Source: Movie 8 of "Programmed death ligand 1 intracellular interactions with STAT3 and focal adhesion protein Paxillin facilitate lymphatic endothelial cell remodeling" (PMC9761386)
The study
The authors ask whether a three-residue motif (TSS) in the cytoplasmic tail of the membrane protein PD-L1 matters for the behaviour of lymphatic endothelial cells. They use SVEC4-10, a mouse endothelial line described as lymphatic, stably expressing GFP-tagged wild-type PD-L1 or a version with TSS changed to AAA (Pdl1 CyMt).

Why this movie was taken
It is one of eight live movies covering the two cell types under vehicle, IFNα, TNFα or both. A confluent monolayer was scratched with a pipette tip, then put in medium with cytokines and SiR-actin (100 nM), a live F-actin probe. Movies 7 and 8 are the IFNα plus TNFα pair; from the order in the text this is probably the Pdl1 CyMt line, but no label confirms it. Single greyscale panel, Cy5 channel (F-actin probe only; GFP not shown), 10× objective, one image every 10 min. The scratch runs vertically between two cell sheets. No clock or scale bar is visible; the delay between scratching and the first frame is unclear.

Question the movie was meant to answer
How do the cells and their F-actin behave over time beside a scratch in the presence of both cytokines?

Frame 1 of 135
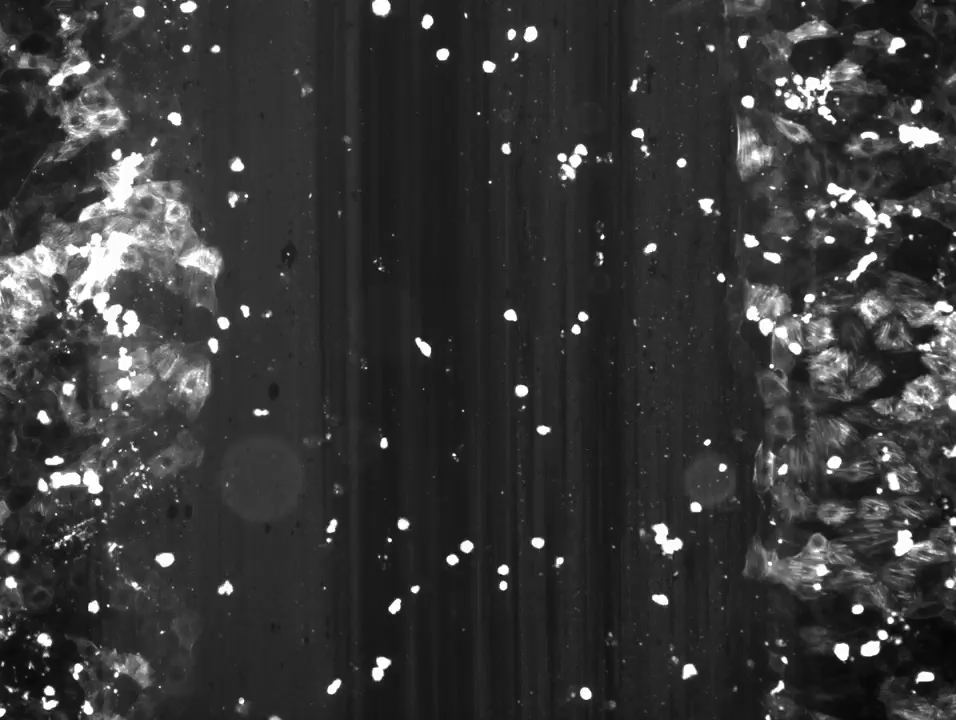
The system is two sheets of SVEC4-10 endothelial cells facing a strip cleared by a pipette tip. In such sheets, cells hold their neighbours through cadherin junctions tied to actin. A free edge normally prompts border cells to polymerise branched actin into lamellipodia, grip the matrix and pull with myosin-loaded stress fibres, while followers stay coupled behind them. PD-L1, best known for restraining T cells, may also act inside the cell through its tail. The experiment asks whether the TSS motif affects this motility when IFNα, which can raise PD-L1 and slow growth, is combined with TNFα, which can loosen junctions and stress or kill endothelium.

At this point the wound is open and no attached, spread cells are evident in the strip. SiR-actin shows parallel stress fibres in many cells, especially in the sheet on the right, and border cells lack obvious broad lamellipodia, so migration has probably barely begun. Labelling is patchy: dark areas within the sheets could be gaps or cells that have taken up little probe. The compact, intensely labelled bodies in the wound and over the sheets are probably rounded, damaged or dying cells, many perhaps dislodged by the scratch, so they cannot yet be blamed on cytokines.

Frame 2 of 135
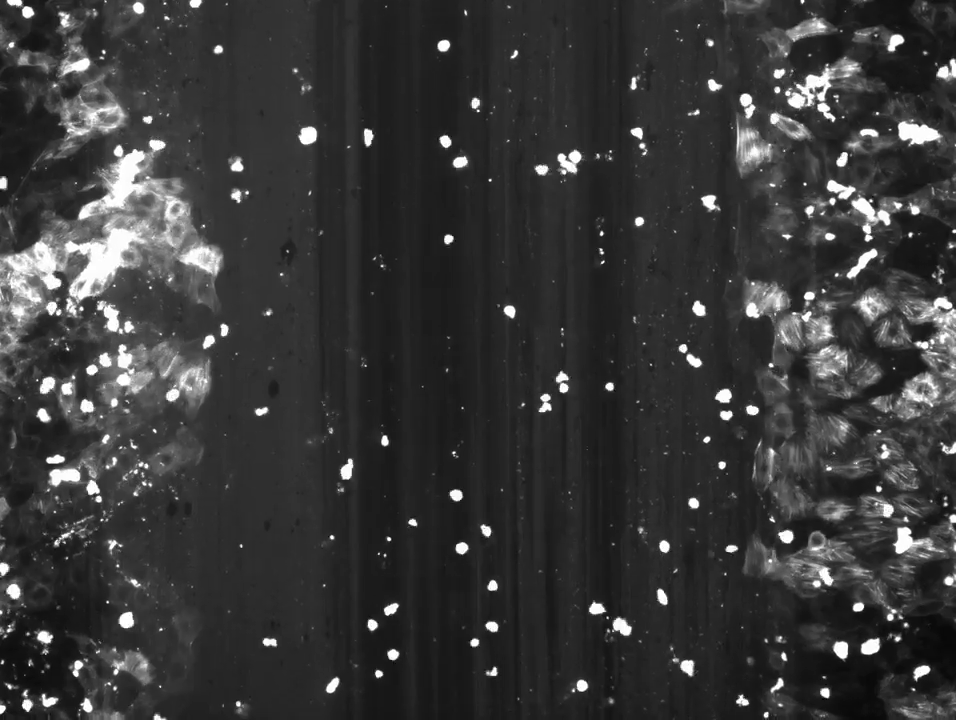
The attached sheets have not yet begun to advance measurably. Over these ten minutes both borders keep their outline, and the border cells keep the same stress fibres with no clear new lamellipodia. That is unsurprising: endothelial cells usually crawl only a few micrometres in this time, and they must first polarise and build new adhesions at the free edge.

The rounded, strongly labelled bodies behave differently. Most in the wound have been rearranged, many apparently by several body widths, too far for crawling, so they are probably loose cells or fragments carried by the medium. A few stay put and may be weakly stuck. Some bodies have also left the right-hand border, uncovering spread cells with intact stress fibres, so at least those were lying on the sheet rather than dying within it. This supports scratch-dislodged material as a source, though it does not exclude cells that died earlier, and no cytokine effect can be read yet.

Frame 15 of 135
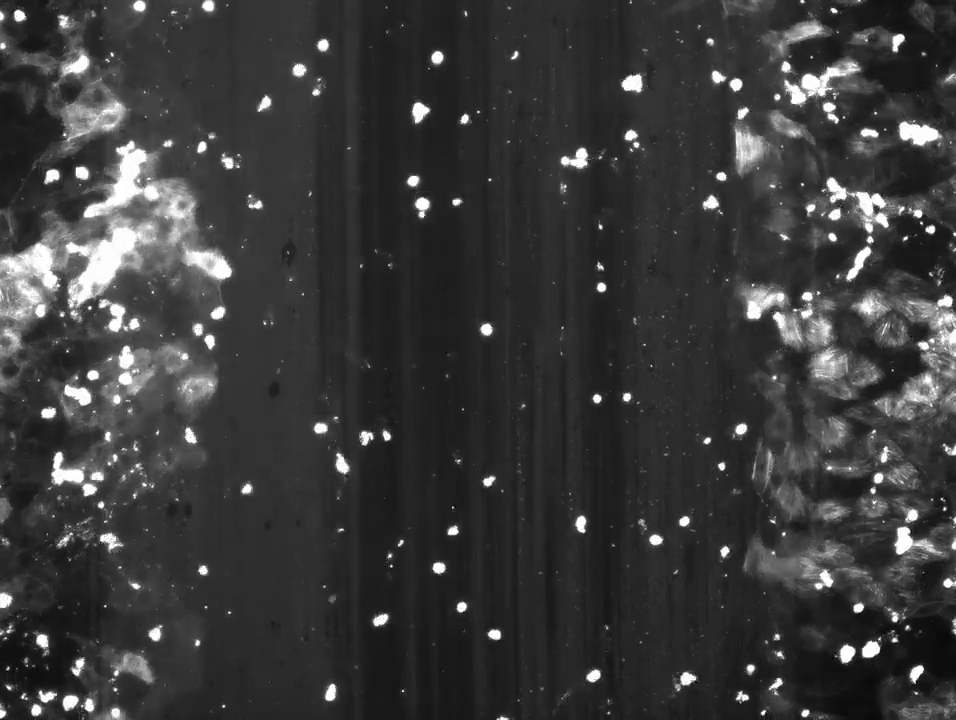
Two hours on, the sheets are hardly closing the wound. The borders sit within a small fraction of a cell width of where they began, and no broad lamellipodia have appeared, although endothelial sheets often show some protrusion by this time. Several left-border cells are instead losing their spread shape. At the tip of the densely labelled cluster, a bright, rounded body appears against the wound-facing end of one cell within the first 20 minutes. That cell keeps its fibres and nuclear outline for over an hour, then narrows with the body into one dense block by 2 hours. The thin, spread cell beside it fades and narrows more gradually. Lower down, a fan-shaped cell with stress fibres rounds up and its lower skirt fades, though its wound-facing front holds its place.

The slow rounding suggests actomyosin contraction outweighing adhesion and protrusion, perhaps through RhoA signalling, which TNFα can activate in other endothelium. The abrupt brightening at the tip is different: it could be a loose body settling there, or a bleb of the tip cell, and scratch injury or early death could contribute. On the right, most attached cells keep their places and stress fibres, so the shape loss is local. Loose bodies still shift through the wound without evident spreading, so they are not repopulating it.

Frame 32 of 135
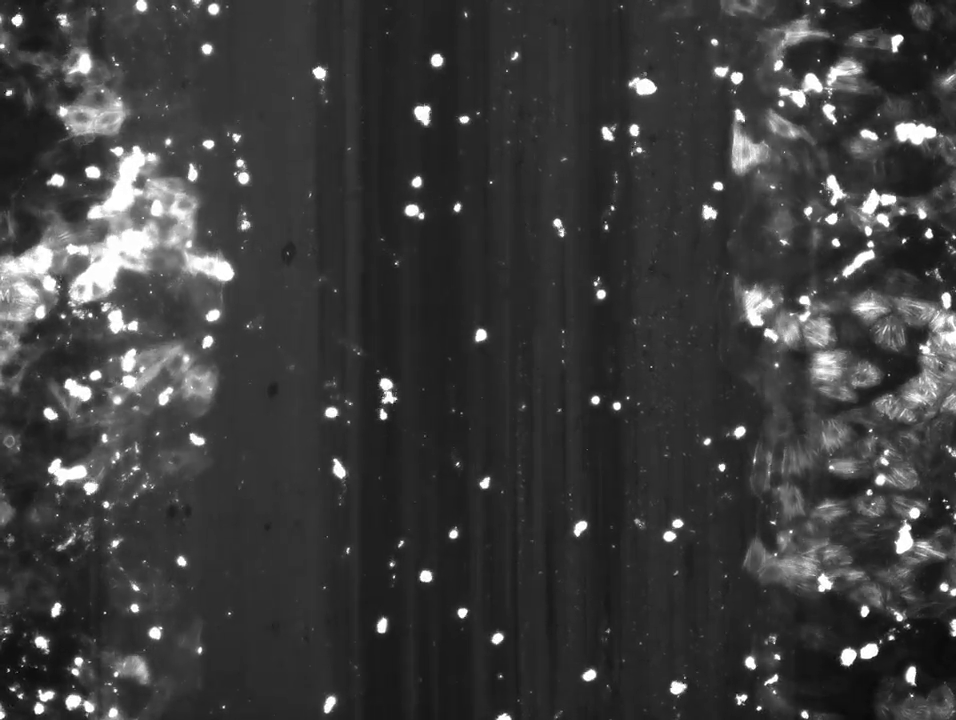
A little over four hours in, the sheets are still nearly stalled: cells remodel in place, and the borders creep by no more than a small fraction of a cell width. The dense tip cell of the left cluster keeps its shape and position, so it has neither respread nor detached. The fan-shaped cell below it broadens again along the border, and a stress-fibre-bearing cell behind it becomes longer. Its earlier rounding therefore looks partly reversible, which fits shifting actomyosin tension better than death.

On the right, one border cell changes from a block to a triangle, with its fibres intact and little forward gain. Farther back, cells hold dense fibre arrays beside a more sharply outlined dark gap, perhaps from contraction or weakened junctions, although stronger probe labelling alone could sharpen it. These cells can still reorganise actin, but probably lack sustained Rac- and Arp2/3-driven protrusion toward the wound.

Many rounded bodies now barely move, suggesting weak attachment, while a few gather into a clump; none spreads.

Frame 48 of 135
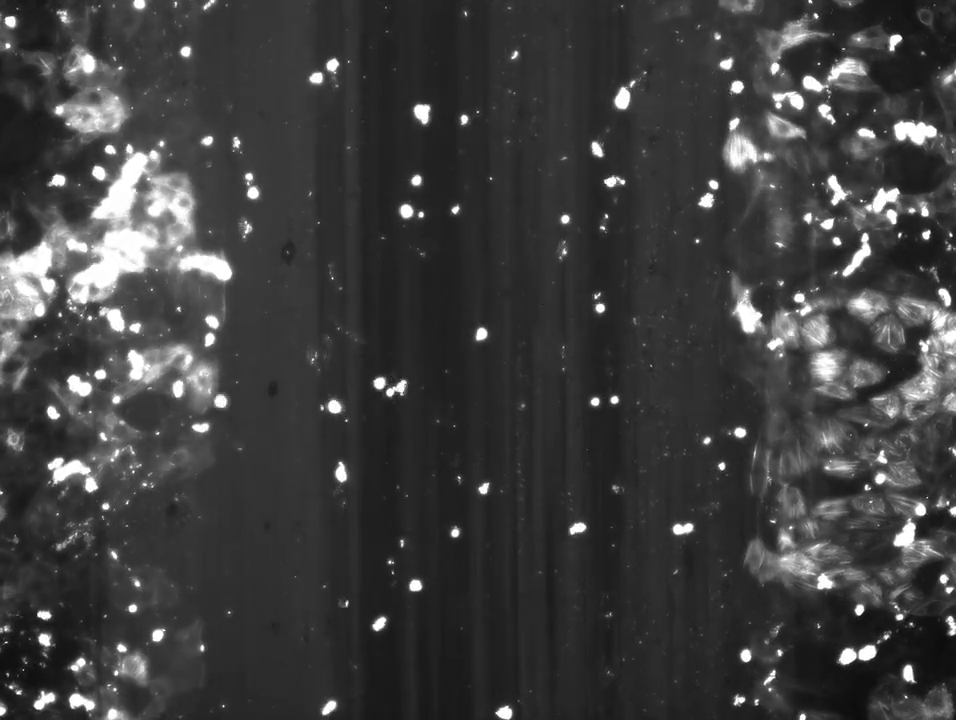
A little over six hours in, the wound is still open and both sheets are losing cover. Just behind the fan-shaped cell on the left, a dark hole roughly one spread cell across opens within a single ten-minute interval near 6.2 hours. Its interior falls to the level of the bare wound floor, so cover has been lost there. A faint, spread cell probably recoiled or detached as contractile tension exceeded its grip. The fan-shaped cell itself stays spread.

On the right, the border cell at the wound-side corner of the fibre-rich group keeps visible stress fibres at first, then over a little more than an hour collapses into a dense, strongly labelled spindle with a thin tail. An attached cell is therefore contracting, rather than loose material settling, and the tail may be a last attachment. Early cytokine-induced death is also possible; recovery or detachment would help distinguish them.

Farther along this border, the triangular cell rounds into a fan and its front edges forward by only a fraction of a cell width. It can therefore still protrude, but a faintly labelled cell beside it gains an arc-like fibre without advancing, and cells behind keep their fibres and dark gap. Actin remodelling remains local, not coordinated into sheet migration.

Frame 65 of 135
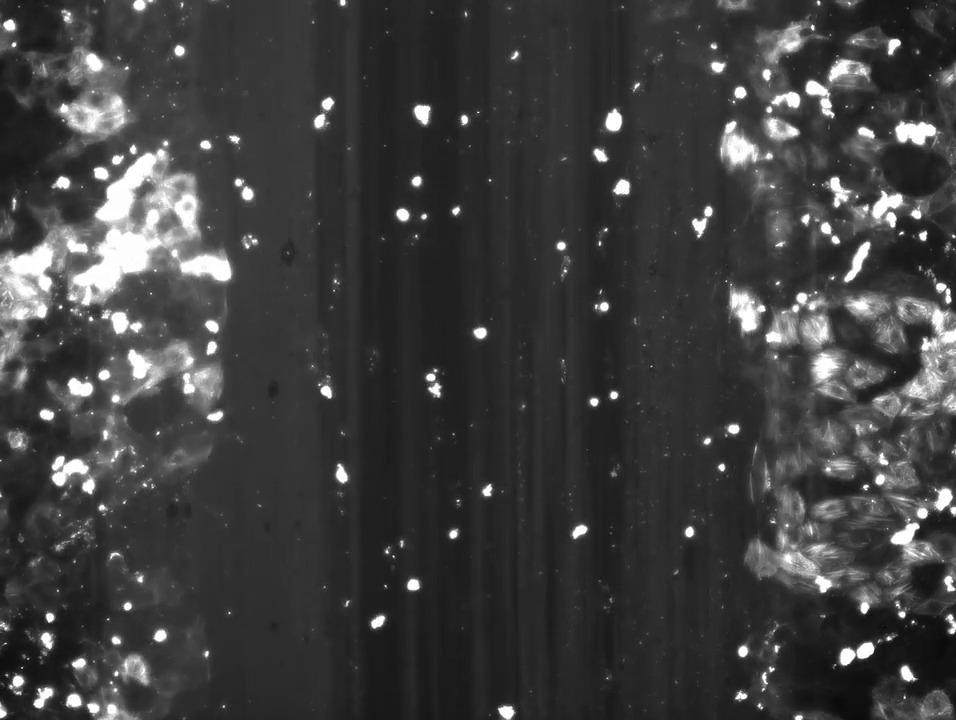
At about 8.7 hours, the wound is still open, but some stressed border cells can recover. On the right, the collapsed spindle at the corner of the fibre-rich group stays compact at first. Later it broadens, its narrow tail gives way to a wider front, and its dense label becomes less uniform. This partial respreading favours reversible contraction over death, and probably means the cell kept enough adhesions to rebuild its actin once tension eased.

Across the wound, the hole behind the fan-shaped cell keeps growing, to about one and a half times its area, as neighbouring cover also gives way. The fan-shaped cell nevertheless widens along the border and edges slightly forward, whereas the dense tip cell still does not respread, so recovery differs between cells. Neither respreading cell leads its neighbours into the wound.

Within the right sheet, the dark gap among fibre-rich cells widens somewhat as those around it change shape. Tension pulling on weakened junctions could explain both openings, but the F-actin probe cannot show junction loss, and a weakly labelled cell could occupy the space in the right sheet.

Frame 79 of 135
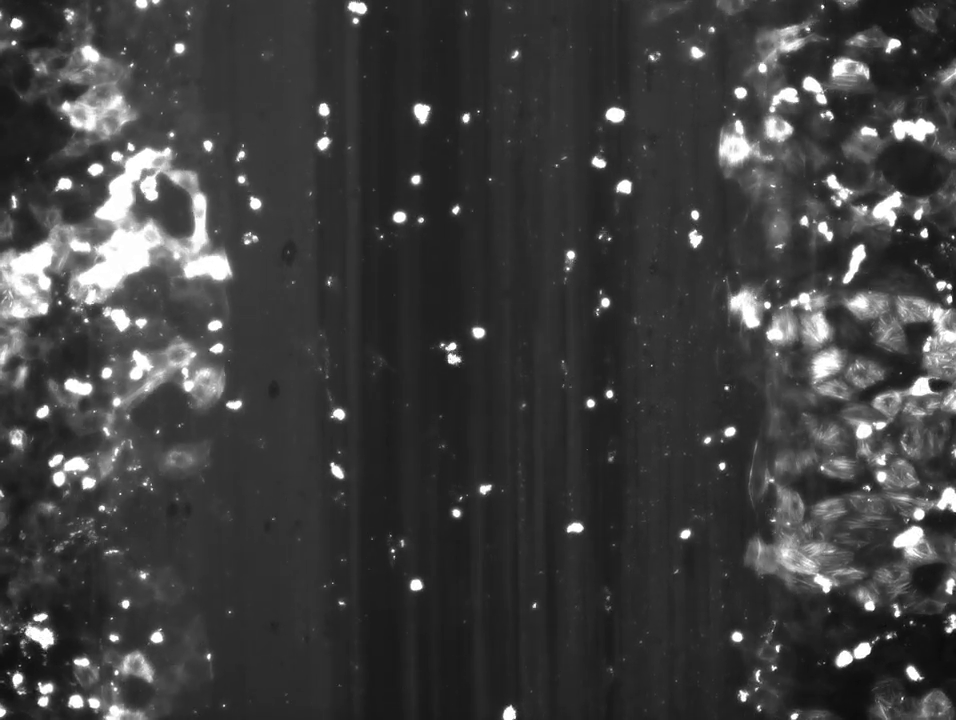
Tension appears to have torn open another part of the left sheet, while the borders scarcely move. The strongly labelled cells behind the dense tip cell stay together for most of the interval, with bright actin cords meeting in an X between them. Then, within a single ten-minute interval near 10 hours, they part and leave a large dark hole rimmed by dense F-actin, with a compact body at its inner edge. The hole persists to 10.5 hours, its wound-facing wall reduced to a narrow band.

The abrupt opening suggests that actomyosin load exceeded the strength of a junction or matrix adhesion, so the cells recoiled. TNFα could weaken such contacts, but death or detachment of a central cell is also possible; junctions are not labelled.

Farther along, the older hole behind the fan-shaped cell also enlarges, and a faint, spread cell beyond it draws into a compact shape. The fan-shaped cell rounds its lower margin but keeps its spread area and its front, so its recovery holds. On the right, one cell beside the inner gap becomes dense and compact from about 9.5 hours and leaves a small dark hole at its side, while most neighbours keep their fibres. Contractile failure now shows in both sheets, but remains local.

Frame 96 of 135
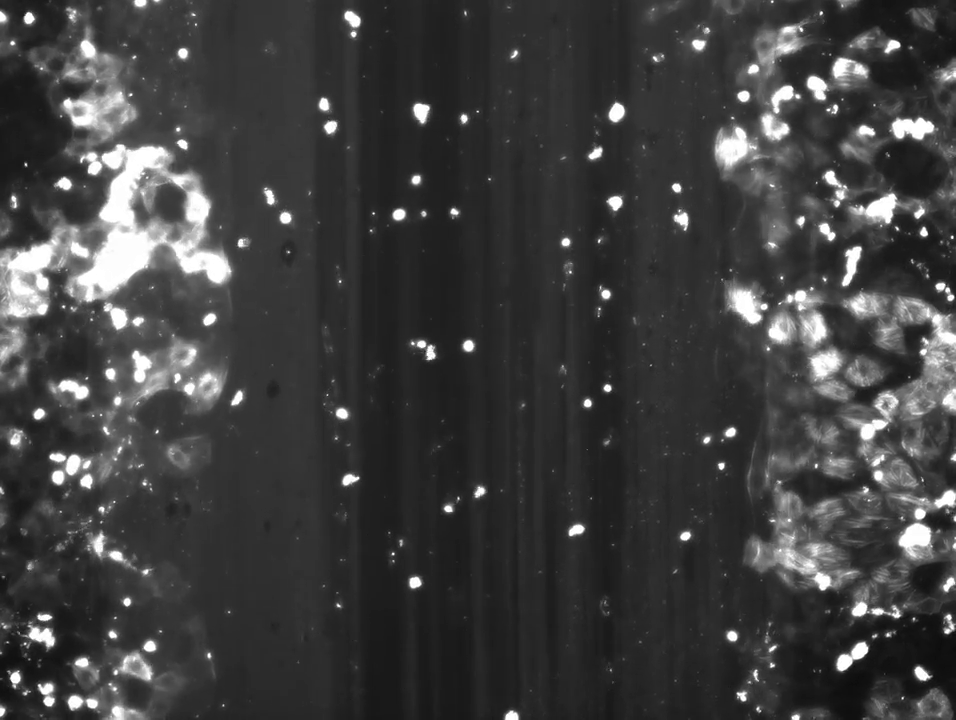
By 12.7 hours, the left sheet is partly repairing its tear, although the borders only creep toward the wound. The compact body at the hole's inner edge is rounded at about 10.8 hours, turns irregular by 11.2 hours, then flattens into a thinner, spread shape against the rim. It is therefore probably a living cell rebuilding adhesions, which weakens the death explanation for the opening. Rounding for division remains possible, though no clear pair of daughters is seen.

The wound-facing wall thickens more gradually from a narrow band, and the hole shrinks to about half its area without closing. The older hole behind the fan-shaped cell shrinks too. Cells spreading inward along the rim, perhaps helped by actomyosin tension, could produce this; a coordinated purse string cannot be shown without myosin or junction labels. In other endothelium, TNFα drives cycles of gap opening and lamellipodial resealing [PMC12454053], but these holes are larger and last for hours.

The dense tip cell still does not respread. On the right, the cell that collapsed beside the inner gap no longer stands out by about 11.5 hours, and the small hole at its side is covered, so it or its neighbours respread. One upper border cell broadens slightly wound-ward with visible fibres. Spreading machinery therefore still works, but mainly serves local repair.

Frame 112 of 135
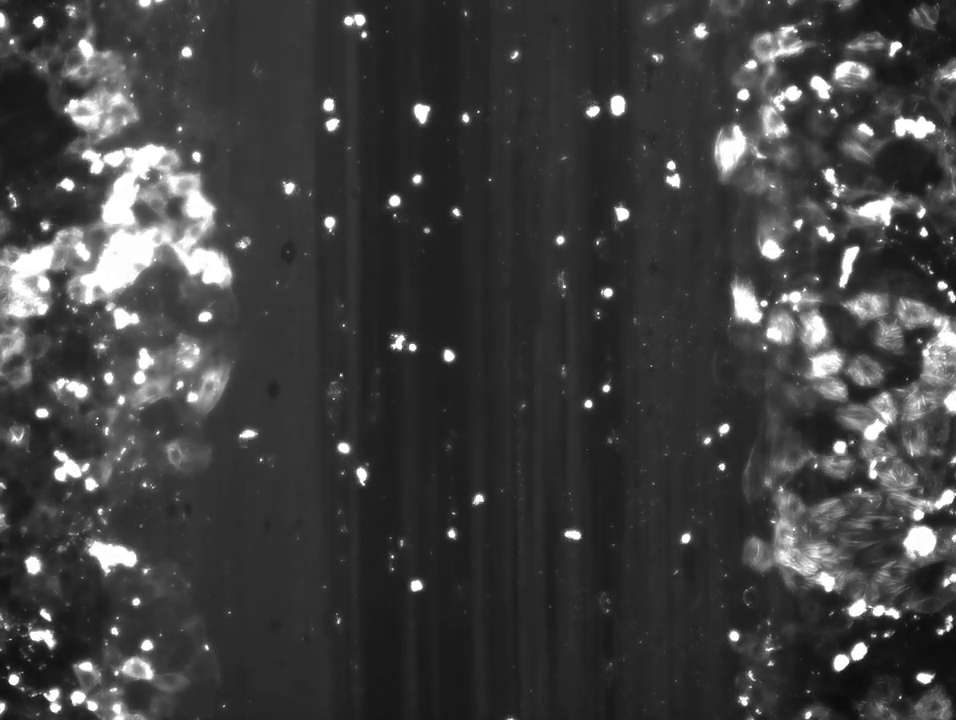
At 14.8 hours, the left sheet has nearly filled its internal tear, while the wound stays open. F-actin-rich processes from the rim gradually reach into the hole until less than a tenth of its area remains as small dark pockets, with no sudden snap shut. That pace fits rim cells spreading into the space, though tension around the rim could help. Overlap of thick cells could also hide a remaining gap.

Farther along this border, the fan-shaped cell builds a broad, fibre-bearing edge that curves along the wound, much of it by about 13.8 hours, again with little forward gain. On the right, by contrast, the corner cell that had respread narrows into a dense block, so its recovery was only partial and temporary. Between it and the upper border cell, a faint, spread cell changes too: from about 13 hours a bright, round body grows at one end of it. That may be F-actin gathering as the cell contracts, blebs or dies, or material collecting on top. Contraction and spreading therefore keep alternating, probably without the shared polarity needed for sheet migration.

In the wound, one small irregular body beside the left border changes shape and shifts back and forth, so it may be a weakly attached living cell, but drift remains possible.

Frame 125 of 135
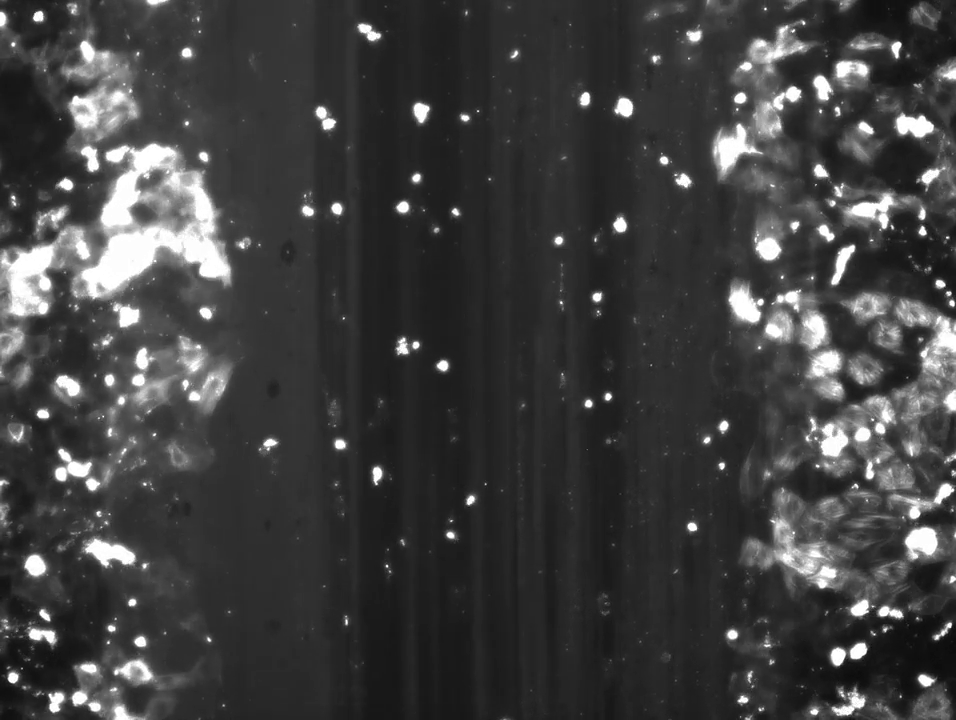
At 16.7 hours, the wound is still open and the border cells keep reshaping with little advance. The fan-shaped cell on the left withdraws its lower edge while its upper corner reaches forward, so its curved front straightens into a point without losing ground or much spread area. Behind it, the older hole has filled with faintly labelled cover, a second local repair. The dense tip cell, stalled for most of the movie, loses its rounded outline late: within about 20 minutes the dark space between it and the cluster fills with F-actin, and the two merge into a tapered, continuous rim. The tip cell may be respreading, or its neighbours may be pulling on it; either would weaken the idea that it was dead. Inside the former tear the cover still looks thin, so sealing is uncertain.

On the right, the upper border cell becomes somewhat denser as a process pointing into the sheet thickens, probably contraction. The corner cell stays compact, and the round body on the faint border cell keeps growing. Over the inner sheet, another round body turns lobed and roughly doubles in size within about 50 minutes, while surrounding cells keep their stress fibres. Loose material could be collecting, but a blebbing, dying cell is also plausible.

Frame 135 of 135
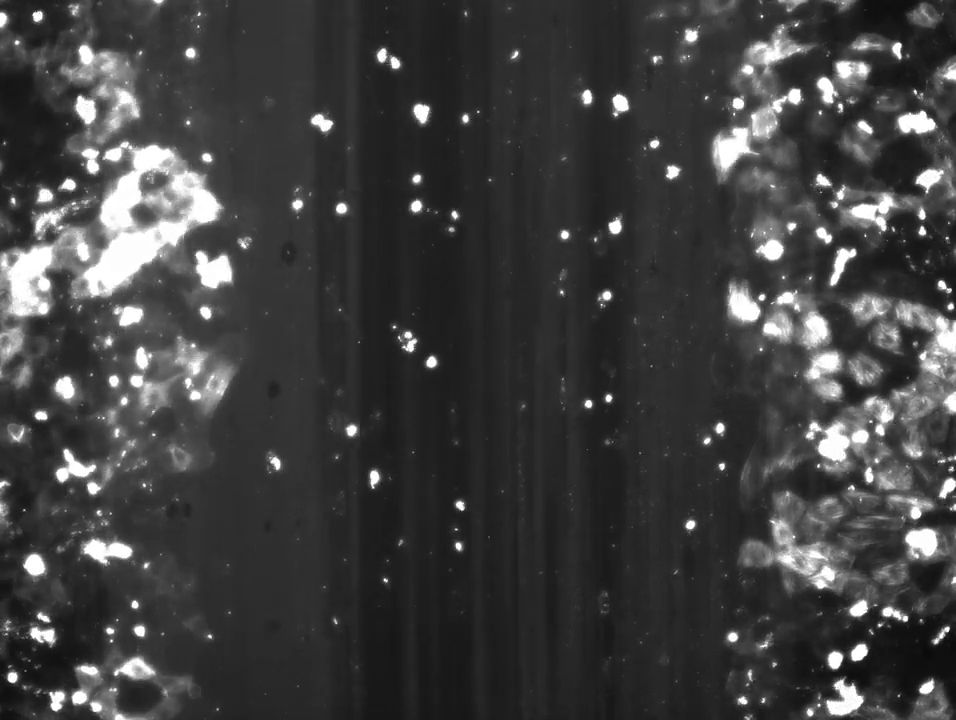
At 18 hours, the left sheet is tearing again, and the wound is less than a tenth narrower than at the start. The F-actin-rich rim at its tip stays continuous until about 17.3 hours. A notch opens by 17.5 hours, and ten minutes later the outermost cell or small group, probably including the old tip cell, is an isolated, angular body. It barely moves while the rim recoils into the sheet, suggesting that its matrix grip outlasted its contacts with neighbours. This favours mechanical coupling over independent respreading in the previous interval, though local death could also break the link. Dark holes persist inside the former tear, so its repair was incomplete.

Farther along the same sheet, another F-actin-rimmed hole opens between about 17.3 and 17.7 hours, again suggesting tension outpacing adhesion. On the right, the upper border cell broadens with visible fibres, so its contraction was partly reversible. It and the fan-shaped cell across the wound have each gained only about half a cell width over the whole movie.

Cells thus contract, tear and respread while the borders merely creep. This movie alone cannot assign that to the cytokines or to the TSS motif.

